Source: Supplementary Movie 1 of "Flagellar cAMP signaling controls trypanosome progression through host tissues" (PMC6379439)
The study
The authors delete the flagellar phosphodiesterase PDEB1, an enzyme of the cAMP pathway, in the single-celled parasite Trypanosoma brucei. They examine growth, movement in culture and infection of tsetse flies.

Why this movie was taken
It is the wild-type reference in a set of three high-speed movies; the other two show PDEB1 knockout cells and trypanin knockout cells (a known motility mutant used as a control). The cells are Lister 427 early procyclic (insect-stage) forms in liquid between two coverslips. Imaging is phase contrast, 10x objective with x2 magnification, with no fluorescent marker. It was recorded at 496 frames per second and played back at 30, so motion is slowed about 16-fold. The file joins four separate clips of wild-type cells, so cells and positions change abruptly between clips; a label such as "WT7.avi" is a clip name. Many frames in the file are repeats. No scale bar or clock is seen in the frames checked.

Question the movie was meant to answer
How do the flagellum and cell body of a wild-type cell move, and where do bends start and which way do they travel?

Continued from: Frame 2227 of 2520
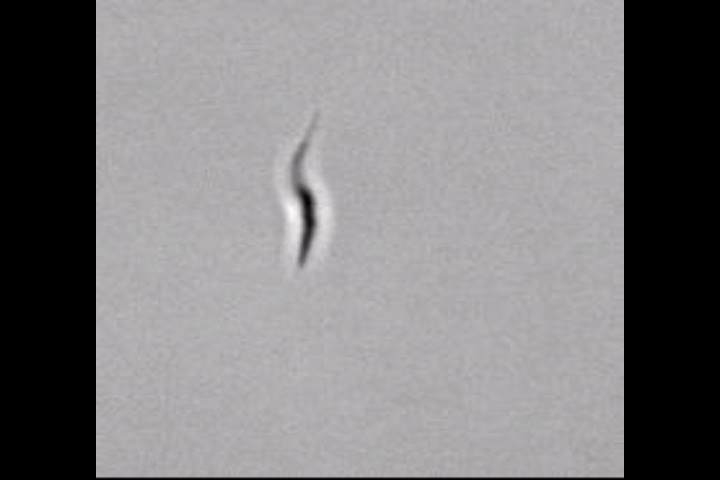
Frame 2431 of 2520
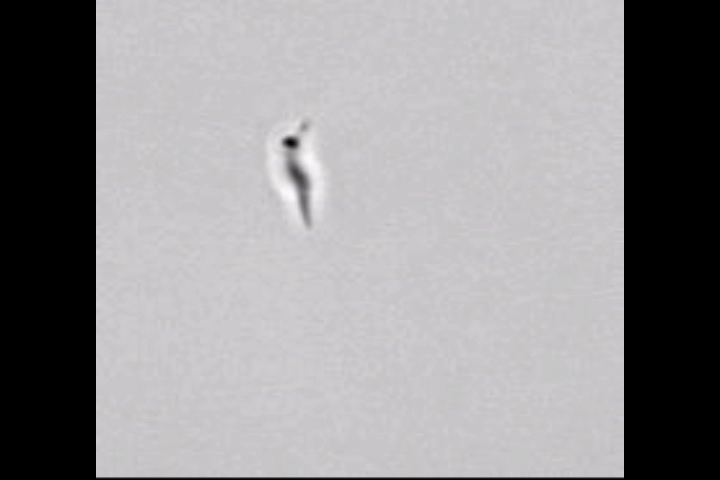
The single wild-type cell swims forward with tip-to-base waves, then its flagellum almost straightens and the beat reverses. At first its posterior advances steadily by about a fifth of a cell length, with modest bends alternating along the cell. Next a bend starts at the front of the body and moves outward: its crest climbs the flagellum, folds it into a tight hook and runs on toward the tip, leaving a zigzag of short opposite bends. A second bend, facing the other way, takes the same base-to-tip route and ends in a new fold with a dark spot. The reversal lasts about 0.2 s, like the reversed-beat dwell of 0.21 s measured in other work on cells with a detached flagellum (PMC9536576).

When the cell re-extends between folds, both its ends lie slightly behind where they were before the first, as expected when the wave pushes the other way. The rear half tilts about 35 degrees one way and then 50 the other, probably viscous counter-rotation to these large bends. The isolated tip, separated from the body by a faint gap, supports a flagellum passing through depth. Rocking has not yet become a settled turn.

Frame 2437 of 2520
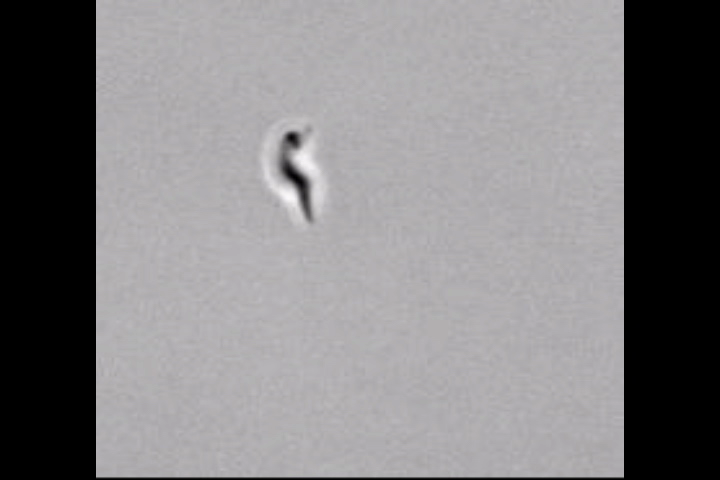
The wild-type cell deepens the fold left by its reversed beat, and the stall continues. The dark spot stays in front of the body, so the flagellum there is still steep or tightly curled. Behind it the pale gap fills with a continuous dark arch, and the mid-body holds a firmer bend the opposite way, probably because the attached flagellum forces alternating curvature into the corset.

The two ends draw slightly together and the rear half tilts only a little further, so this is folding, not propulsion. No bend can be seen to travel in so short a step, so it does not show whether the beat is still reversed or has turned back to tip-started. Rolling could also have brought an existing arch into view.

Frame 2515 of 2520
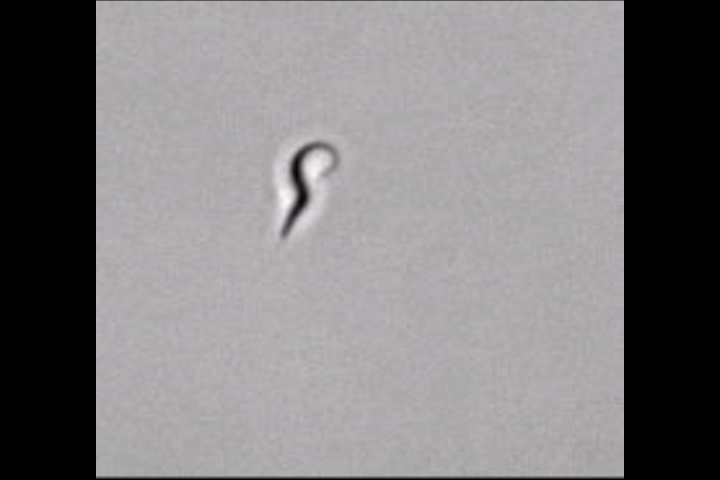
The wild-type cell ends this stretch turning rather than swimming, and its beat is tip-started again. The dark spot opens into a smooth arch, a fresh narrow hook appears at the reaching tip, and that hook moves back to the body, ending the reversal. The front half then holds a large curve to one side and the mid-body an opposite kink, both almost fixed, while the distal flagellum curls and re-extends about every 15 recorded frames. Each time a reverse bend seems to pass from the tip into the held curve and vanish there, as in the turning cell of the previous clip, although such a fast beat is coarsely sampled.

The rear half swings steadily the same way, roughly 40–45 degrees in all. The posterior shifts sideways and slightly backward by about a fifth of a cell length, so thrust remains poor. Probably dynein activity is biased to one side of the axoneme, and viscous drag counter-rotates the body. The flagellum is now mostly in view, so this turn need not stay out of plane.

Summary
Wild-type *T. brucei* swims by bending one flagellum attached to an elastic, microtubule-supported body. Dynein probably switches sides along the axoneme, so opposite bends coexist, and the attached flagellum passes them to the body at reduced amplitude. Tip-to-base beating drives swimming; reversed, base-to-tip episodes accompany stalls, backward slips and one large turn.

Six cells appear in four clips (playback times from frame numbers). In the first (frames 126–721, 4–24 s), one cell swam forward, reversed briefly (about 416–456) and then beat with little travel; its neighbour held a fixed arch with a reversed beat (136–386), turned by about 80 degrees, then beat tip-to-base and turned again. In the second (726–1326, 24–44 s), one cell swam steadily at about 16–18 beats per second; the other slipped backward with slow base-to-tip bends. In the third (1326–1925, 44–64 s), a single cell swam straight, stalled with a locked body curve, turned and swam on. In the last (1926–2515, 64–84 s), a cell swam until about 2310, reversed for about 0.2 s (2326–2431), then turned with a tip-started beat. Rolling and out-of-plane bending probably accompanied several phases.

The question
Answered. During forward swimming, bends start at the free anterior tip and travel toward the base: a tip hook forms, moves to the front of the body and fades near mid-body while a reverse bend starts ahead of it. This holds for all four cells while they swim (126–361, 726–1326, 1326–1481, 1721–1925, 1926–2300). Four of the six cells also send bends the other way, starting in the body or at its front and moving to the tip: 136–386, 416–456, 766–801, 976–1001, 1081–1141 and 2326–2431. None of these episodes gave forward progress. The single cell of the third clip and the swimmer of the second showed no reversal. The direction of the fast distal beat in the locked postures (1525–1690, 2456–2515) is tip-to-base but less firmly sampled, and that of the second clip's right cell after 1190 is unresolved.

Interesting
1. Cells turn under either wave direction. One reoriented by about 80 degrees with a reversed beat on a locked, arched body (136–400), as in procyclic tumbling described elsewhere (PMC6737910). Others rotated by about 40 degrees or more with one-sided, tip-started hooks (517–643, 1525–1693, 2437–2515). High confidence in direction for the first two, moderate for the last two; test by tracing curvature in every recorded frame across many turns.

2. A locked proximal curve does not require beat reversal. At 1525–1690 and 2456–2515 the body and proximal flagellum hold a curve while only the distal flagellum beats, still from the tip; thrust returns when waves again reach mid-body (1721–1925). How far a wave penetrates into the body, as well as its direction, may set thrust. Moderate confidence; test by relating wave reach to displacement, and by asking whether cells lacking PDEB1 lock or reverse more often.

3. A compact spot moves from the tip toward the body (681–703, 1501–1511, 1686–1691), with flagellum emerging ahead; in the reversing cell of the second clip it moves the other way. It is probably a steep stretch between bends, so it marks a wave travelling through depth. It can also persist (2431–2446), so a tight curl remains possible. Moderate confidence; test with high-speed holographic or multi-plane imaging of a labelled flagellum.

